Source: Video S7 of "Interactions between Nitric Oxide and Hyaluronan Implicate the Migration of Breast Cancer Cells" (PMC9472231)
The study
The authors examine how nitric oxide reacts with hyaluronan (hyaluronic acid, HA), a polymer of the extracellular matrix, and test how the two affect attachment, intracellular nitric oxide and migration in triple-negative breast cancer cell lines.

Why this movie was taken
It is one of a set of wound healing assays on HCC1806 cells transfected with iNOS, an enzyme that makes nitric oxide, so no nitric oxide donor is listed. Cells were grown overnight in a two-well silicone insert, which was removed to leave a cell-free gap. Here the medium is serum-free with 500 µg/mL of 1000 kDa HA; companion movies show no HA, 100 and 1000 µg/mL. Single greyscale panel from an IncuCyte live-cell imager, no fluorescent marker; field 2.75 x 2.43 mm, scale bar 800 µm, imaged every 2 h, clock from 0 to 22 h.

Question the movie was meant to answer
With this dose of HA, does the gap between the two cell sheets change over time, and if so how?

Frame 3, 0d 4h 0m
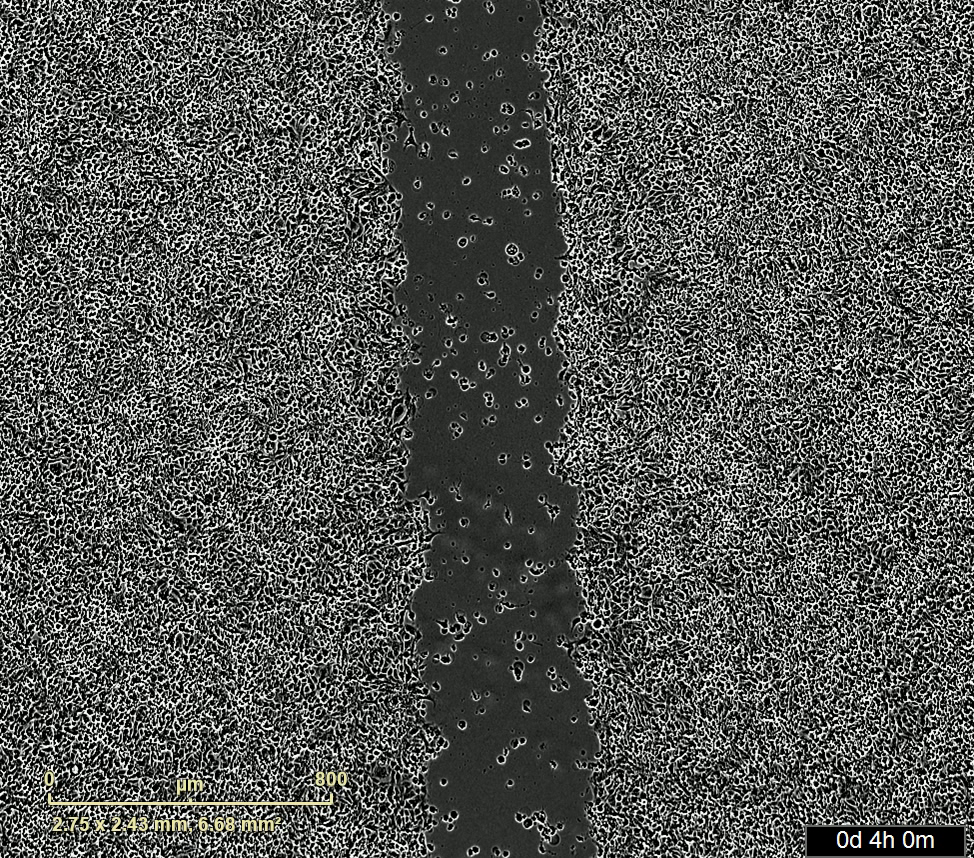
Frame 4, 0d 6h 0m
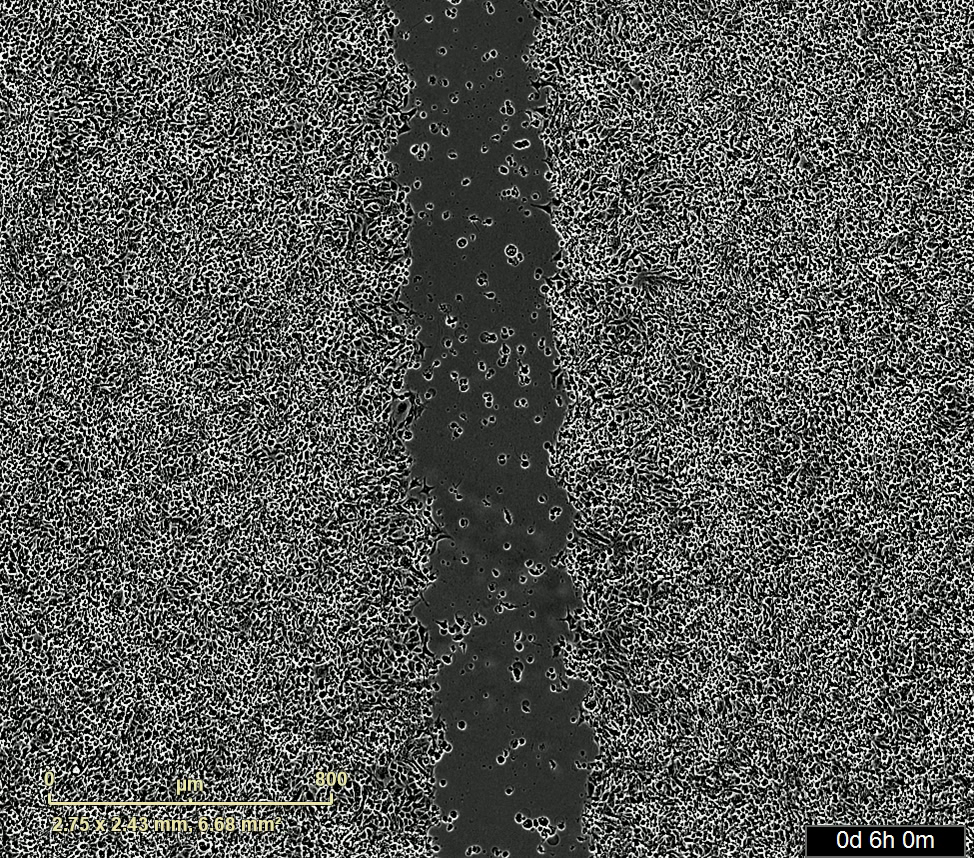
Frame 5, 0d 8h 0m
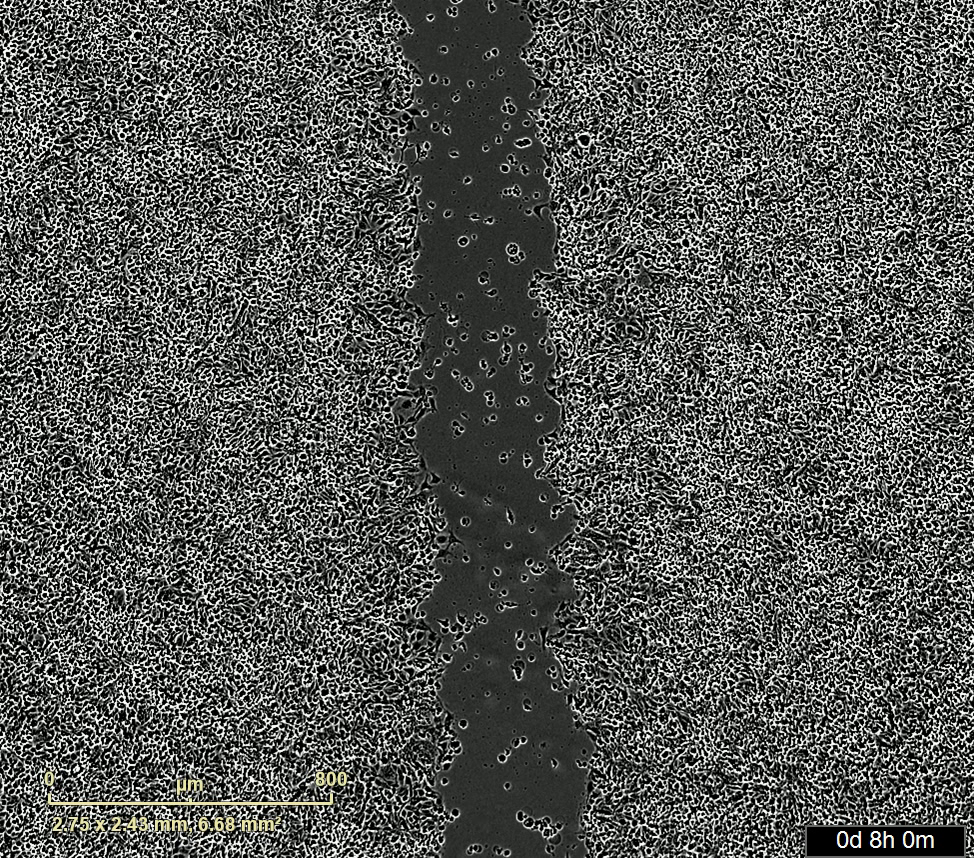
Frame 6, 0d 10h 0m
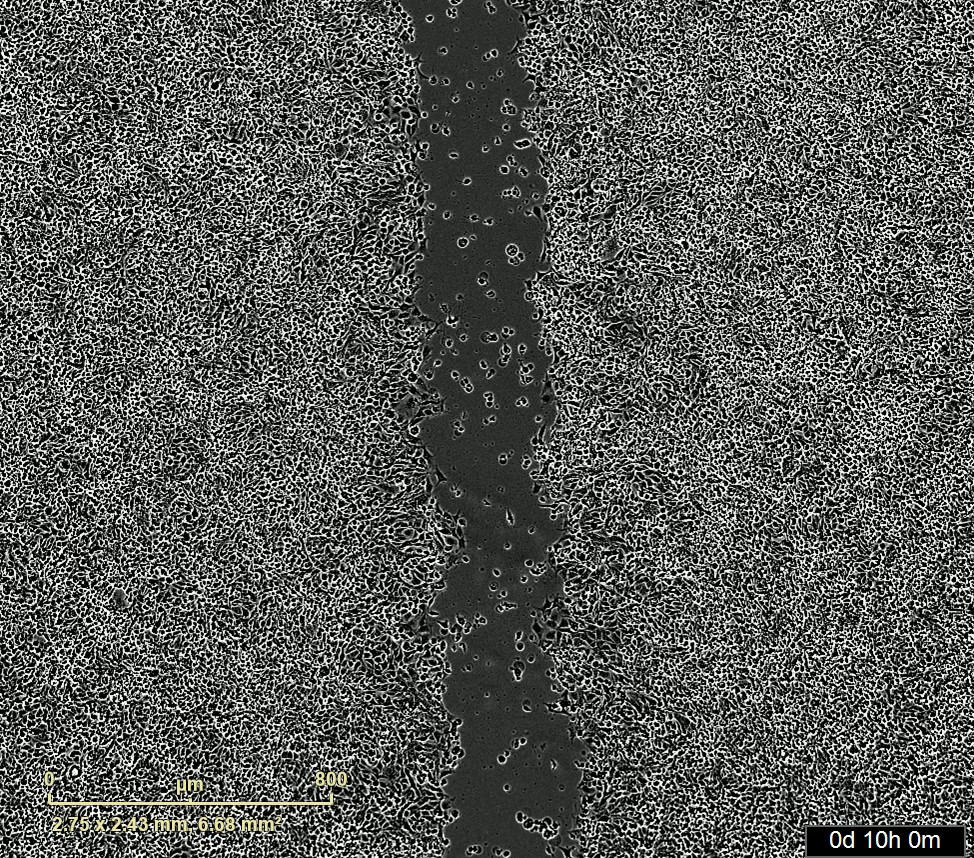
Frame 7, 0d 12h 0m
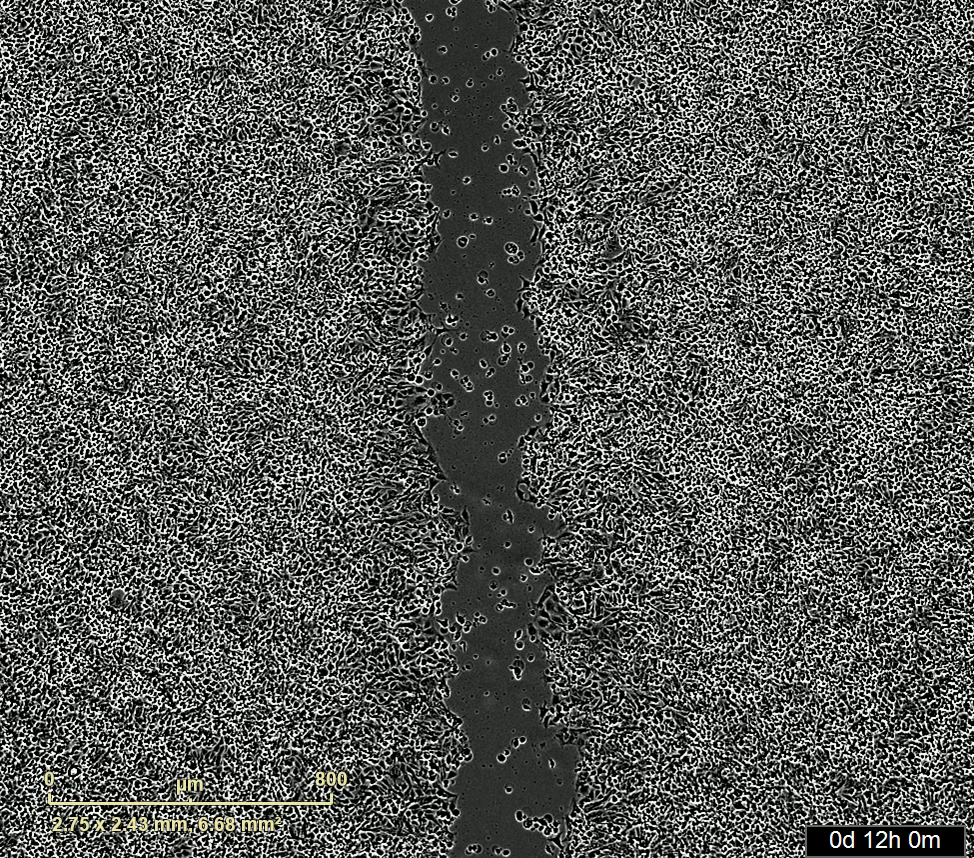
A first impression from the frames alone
Stranded round cells lose their rounded appearance once a sheet overtakes them. Frames: dozens of bright, round, nearly stationary cells lie in the gap at 0 h. The sheets later cover most of that ground, yet the zone behind the margins at 18-22 h does not contain a matching number of bright round bodies, and no large pile of rounded cells builds up at the fronts. Earlier notes say these cells stay round while isolated but not what happens after contact. Established: epithelial-type cells often spread better with neighbours, and sheets can also crawl under, extrude or engulf loosely attached cells. Inference: contact may rescue spreading, which would mean many stranded cells are viable but unable to spread alone in serum-free HA. Alternatively, the sheet may crawl under or clear them. The outcomes differ in whether stranded cells add to closure.

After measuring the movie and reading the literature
Round stranded cells become untraceable inside advancing sheets
Round cells left in the gap stay put until a sheet reaches them and mostly cannot be recognised 4 hours later (2 of 66 matched), but overlap with the crowded sheet could hide unchanged cells just as well, so the movie cannot show whether they spread, were covered or were cleared.

No test available in this movie can show what happens to a stranded cell after contact: that needs a nuclear or viability label and faster imaging. What can be shown is narrower.

When the insert is lifted, small round HCC1806 cells remain on the bare strip. Until touched they barely move (87 bodies, median 0 px per 2 h) and do not enlarge. I matched each cell to its own last free image. Isolated cells match in 170/321, 126/251 and 66/191 comparisons at 2, 4 and 6 h. At 0, 2 and 4 h after contact, with the same lags, 25/80, 12/75 and 2/66 match. With a looser threshold 15/66 still match at 4 h. So recognition is lost soon after contact, though not at once: by eye, in 14 cells I chose, about eight were recognisable at 2 h and about five at 4 h.

The claim that swept ground holds too few round bodies is not shown. One counter falls (104 to 44) but finds almost no pasted cells; another rises (66-77 to 104) but finds about 30%.

Could the cells simply be hidden? Unchanged cells fully superimposed on sheet texture are re-found in 4/179 trials at the 6 h lag, like the real 2/66, and losing about 1.7 um of rim to the sheet has the same effect (2/179). But mild overlap does not suffice: half-strength texture leaves 12/179, quarter-strength 29/179, and clean pastes 41/179. In the first two hours real cells match better than full superposition allows. Masking is therefore sufficient but unproven; I put it at about 55%. Spreading (1 ambiguous cell of 14), engulfment or lysis (1 of 14) and displacement remain open. A wider search of 42 um recovers almost none, but would miss moved and hidden cells.

The same loss occurs in all three measured companions, at +4 h 0/18, 0/48 and 3/68, so nothing ties it to hyaluronan, with one field per dose.

The paper plots only gap area. Figures 12 and 13 show leftover cells in the gaps without reporting their fate, and Figure S18 and the video captions add nothing on them. The nearest paper opened, PMC3167843, reports latent cell death in an epithelial scratch assay; I read keyword passages only. What remains is a set of tracking counts, not a mechanism.

Verdict: the loss of recognisability is real; reading it as loss of roundness is not supported, and image overlap is the likeliest single cause. A caution for gap-area measurements, of low interest.

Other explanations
(a) Contact rescues spreading in some cells: about 15%. For: cell 90 joins the front and looks polygonal (1 of 14, ambiguous); mild masking does not explain the loss. Against: about 8/14 still recognisable 2 h after contact. Cause untested. (b) Sheet goes over or under cells that stay round: a form of the masking case; fits full superposition; depth not imaged. (c) Engulfment or lysis: cell 30 turns granular before being lost (1 of 14); about 15%, no viability dye. (d) Pushed away: searching 15 px (42 um) rather than 5 px changes +2 h from 0.16 to 0.16 and +4 h from 0.03 to 0.05; about 10%, because a moved and masked cell would be missed too. (e) Drift or tracking failure: about 5%; isolated cells match at the same lags. (f) HA-specific: not supported; the untreated movie shows it too, though with only 18 contacts and one field per dose.

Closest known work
Nearest opened: PMC3167843 (keyword passages), epithelial wound assay: latent cell death appears hours after scratching, and lysate was added to mimic debris. Same: dying or damaged material at a moving sheet. Different: scratch or enzyme wound; the passages read do not follow stranded round cells through contact. PMC10514857 (keyword passages): scratch protocol, debris washed away. PMC6695441 (keyword passages): non-professional uptake of cells, cell cannibalism noted in breast carcinoma; a possible fate, not tested here. Search openings only, not read: PMC5505699 and PMC10907354, entosis; PMC9276766, tissue-sheet collisions. What is left as new: only per-cell tracking counts across contact in four movies; no new mechanism. Ten searches is a limited search.

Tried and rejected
First ring template: about zero recall for pasted cells, its fall is uninformative. Second template: about 30% recall. Full-patch matching: sheet enters the patch, replaced by a masked core. My first masking test compared lag-2 h pastes with cells at longer lags; repeated at matched lags with graded overlap and counts, which weakened the masking claim from about 80% to 55%. Calling it the decisive test was too strong. Stranded-cell numbers against HA dose (20, 52, 87, 68 tracked): one field each, unequal gaps, not pursued.

